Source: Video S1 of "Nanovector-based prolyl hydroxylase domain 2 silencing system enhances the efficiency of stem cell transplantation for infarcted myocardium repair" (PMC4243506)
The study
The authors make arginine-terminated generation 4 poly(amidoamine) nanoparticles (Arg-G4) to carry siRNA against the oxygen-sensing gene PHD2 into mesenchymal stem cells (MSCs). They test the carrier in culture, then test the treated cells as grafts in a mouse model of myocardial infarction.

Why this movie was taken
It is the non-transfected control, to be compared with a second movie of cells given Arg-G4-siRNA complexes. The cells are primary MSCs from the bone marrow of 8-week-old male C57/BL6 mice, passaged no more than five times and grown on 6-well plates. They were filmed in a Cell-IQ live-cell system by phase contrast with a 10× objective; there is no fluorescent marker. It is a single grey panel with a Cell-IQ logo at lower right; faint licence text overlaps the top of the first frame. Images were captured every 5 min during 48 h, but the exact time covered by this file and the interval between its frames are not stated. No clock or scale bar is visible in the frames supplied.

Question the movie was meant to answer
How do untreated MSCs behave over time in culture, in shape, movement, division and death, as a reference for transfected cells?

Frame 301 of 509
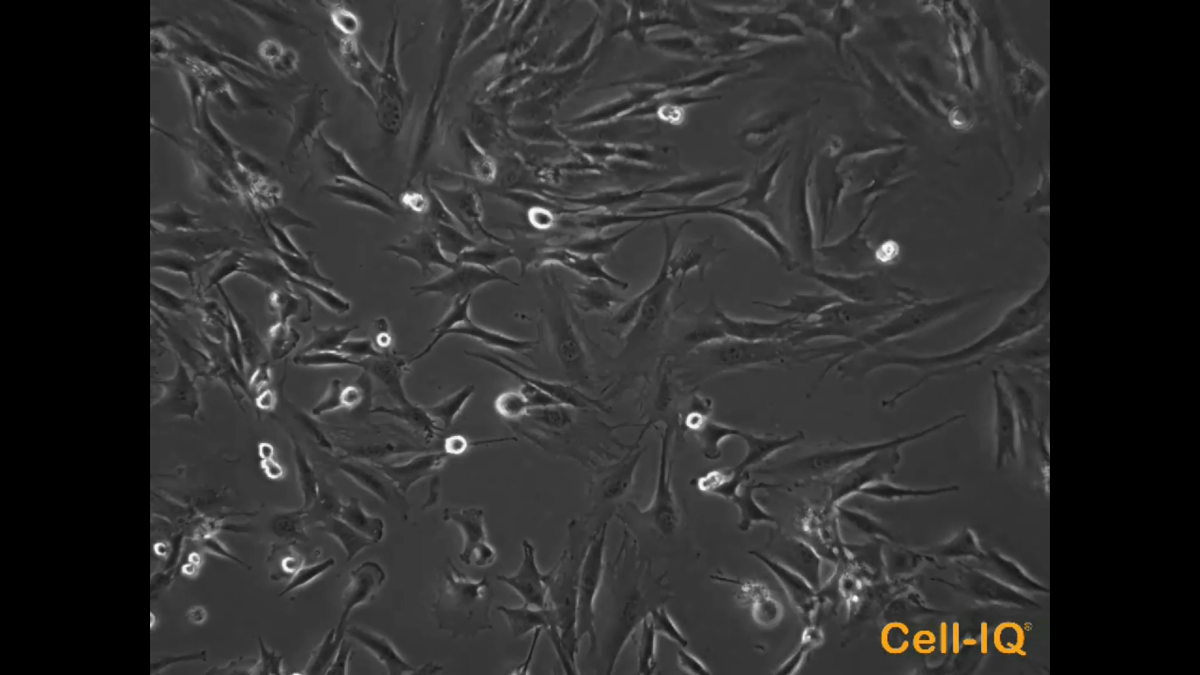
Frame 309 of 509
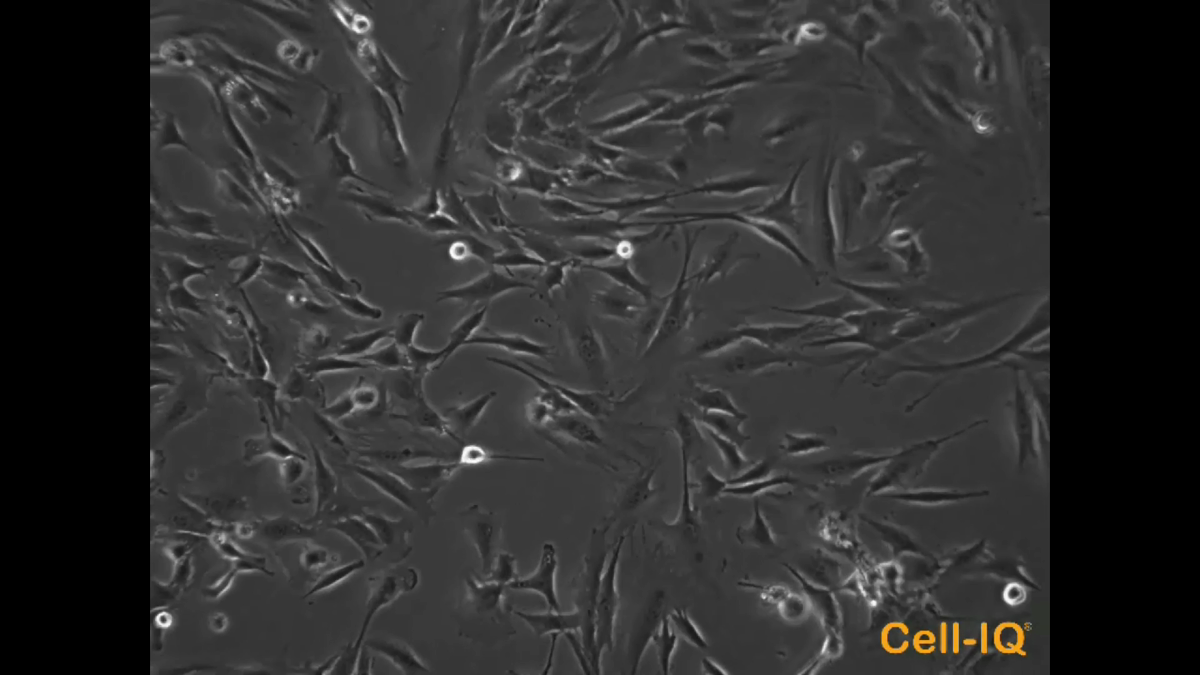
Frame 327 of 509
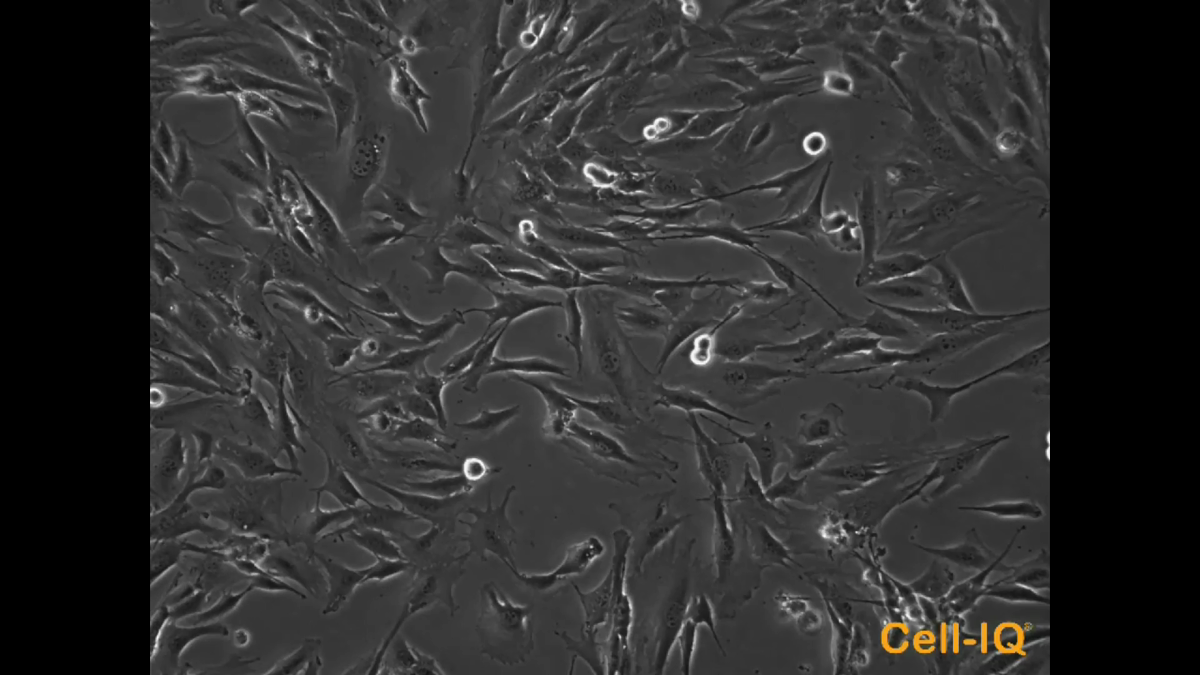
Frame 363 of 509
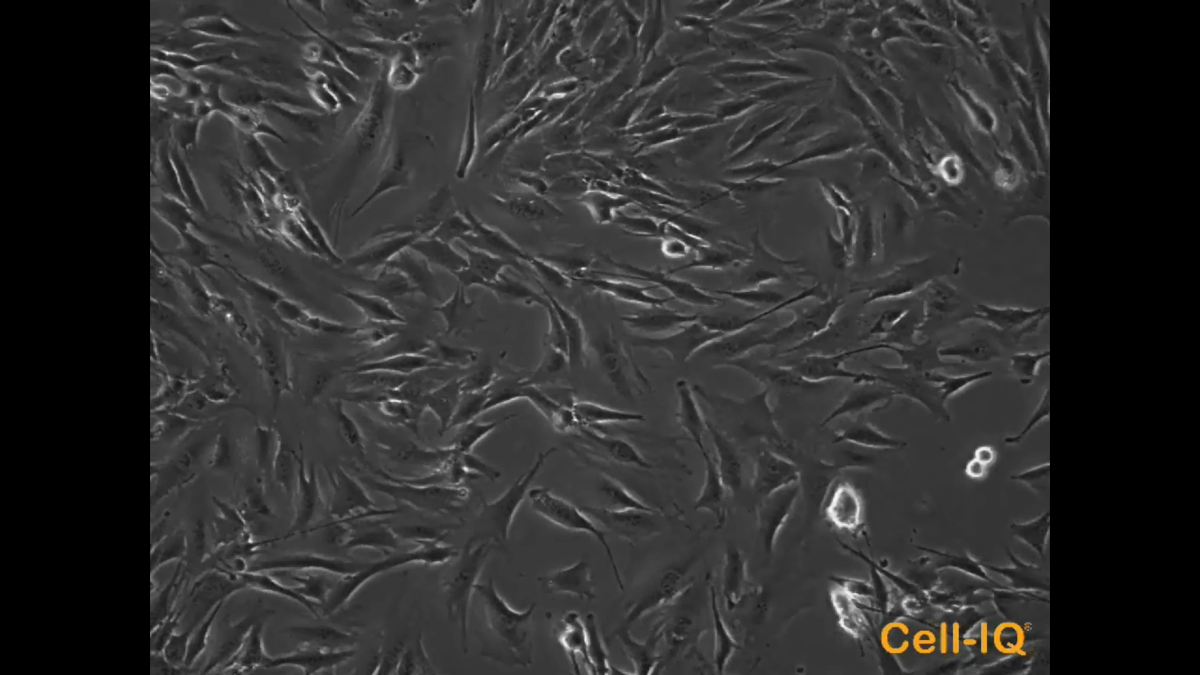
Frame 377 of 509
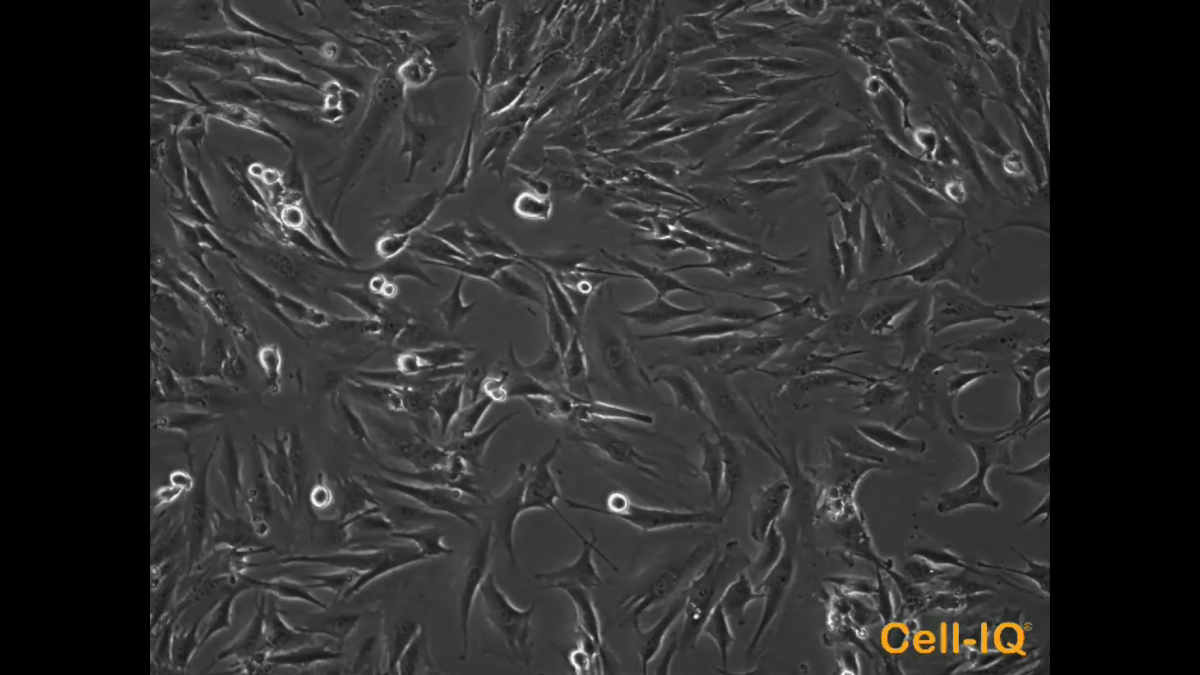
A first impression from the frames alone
Very large, multi-nucleolated MSC stays spread for much of the film, then rounds oversized and breaks into several lobes and apparently several cells. Frames show an unusually big, flat cell with many dark nucleoli, clear at 301-349 and again at 421-469. It rounded near 482 to about 1.5 times the usual rounded-cell diameter, was lobed at 493-494, and left several angular or slim cells by 504-509. Large nuclei and oversized mitotic spheres are known to accompany raised DNA content. Inference: a polyploid MSC re-entering the cycle, possibly with multipolar or reductive division, so a large flat cell in a control is not necessarily senescent. Blebbing binary daughters or a neighbour lying over it could imitate this.

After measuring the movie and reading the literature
A giant flat stem cell rounds and divides
In one untreated mouse bone-marrow stem-cell culture, one very large flat cell stayed spread for about 21 hours, then rounded into the largest ball detected in the film and split, most clearly into two; at least one of the apparent extra offspring is a small cell that spread beside it before it split.

DNA content, spindle poles and senescence cannot be tested in this unmarked film, so what follows concerns shape and division only.

Large, flat cells in stem-cell cultures are often assumed to be worn out. The reader noticed one that rounded up late in the untreated control and seemed to break into several cells. The rounding and division hold, for 1 of 1 such cell followed. The number of offspring was overstated.

The movie has 143 distinct images; matching one panel of Fig 4A to Video S2 gives 20 minutes each. The giant can be traced back to frame 247, about 21 hours, with short stretches where it is partly hidden. Its nucleus was roughly 24 by 38 pixels, larger than its neighbours' by eye. It pulled in between frames 476 and 480 and became a smooth 33-pixel sphere, the largest of 219 round detections. The automatic set of 40 dividing cells averages 21.9 pixels, but it missed this very division, so it gives scale and not a significance test.

Frames 490-494 show two unequal main lobes with a rough rim, 497 shows two halves, and these spread by 501-508. One further patch at 501 cannot be resolved, and the film ends too soon to settle it.

Some apparent offspring are not offspring. At 487 two small spread shapes lay beside the giant while it was still one ball. One probably comes from a pair that had stayed rounded nearby for about six hours, although the track breaks at 480; the other may be an older spindle cell. Whether the giant's margin kept the pair from spreading is untested, and other cells stayed rounded as long elsewhere.

In Video S2 the three largest round cells also came from flat cells with large nuclei, and 3 of 3 divided: two in two, one possibly in three, with a neighbour touching it. Against this, 0 of the next 3 largest round bodies in the control divided normally, so size alone does not mean mitosis. I chose cells after they rounded, so I cannot say what fraction of large flat cells divide.

The paper reports only population growth and apoptosis. The nearest known result is that 13 of 17 mouse bone-marrow stem-cell preparations became polyploid in culture; tetraploid mouse fibroblasts divide in two or three. Another laboratory found diploid cells in another strain. What is left is one filmed example: this giant flat cell was still able to divide. Polyploidy is likely but unmeasured, and multipolar or reductive division is not shown.

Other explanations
1) Multipolar or reductive division into three or more, 0.2. For: scalloped lobes at 490-494, unresolved patch at 501, possible three-lobed case in S2. Against: two halves at 497; two small shapes at 487 precede cleavage.
2) Death or blebbing, 0.05. For: ragged rim. Against: both halves smooth and spread by 501-508; degenerating cells look different.
3) Oversized sphere contains a second stacked cell, 0.1 as a contributor. For: only one small lobe is visible at 480. Against: a smooth single ring with one dark centre at 483 and 487.
4) Large but diploid cell, 0.25. Only DNA measurement can decide.
5) Video artefact: rejected; repeats are present, but the event spans nine distinct images (480-508).

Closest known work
Nearest: PMC4446078 (passages read): 13 of 17 (76%) mouse bone-marrow MSC preparations, from C57Bl mice, polyploid in culture by DNA content, checked by chromosome spreads. Same strain and tissue; bulk measurement. What is left as new is one filmed cell, giant through a long interphase and then dividing, without a ploidy measurement.
PMC3208627 (passages read): live imaging of drug-induced tetraploid mouse embryonic fibroblasts; 88% of normal-p53 cells entered mitosis; two-way and three-way divisions shown. Different cell type.
PMC3248137 (passages read): tetraploid mouse fibroblasts; those dividing in two stay stable, multipolar division common soon after tetraploidisation.
PMC6565746 (passages read): tetraploid mouse cardiac interstitial cells escape senescence; its own FVB bone-marrow MSCs were diploid, which goes against assuming polyploidy.
PMC6447157 (passages read): time-lapse of bone-marrow stromal colonies with spread area and senescence; no ploidy account found.
PMC12191188 (passages read): MSCs divide in suspension and most pairs separate 30-60 min after re-adhesion; relevant to the long-rounded pair.
PMC13473582 (searched, no matching terms).

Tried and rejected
Counting every angular body at 501-508 as a daughter: rejected, because two small spread shapes are present at 487 while the giant is one sphere. Texture in a box to time the retraction: uninformative, because the small rounded body crosses the box at 472-476. Reading the other largest S1 round bodies as giant mitoses: 0 of 3. The automatic division picker as a fair size reference: limited, because it missed the giant itself. Frames as independent time points: rejected, about 72% are repeats. Searches for three-daughter MSC division or a giant-cell MSC time-lapse gave no direct match in ten searches.

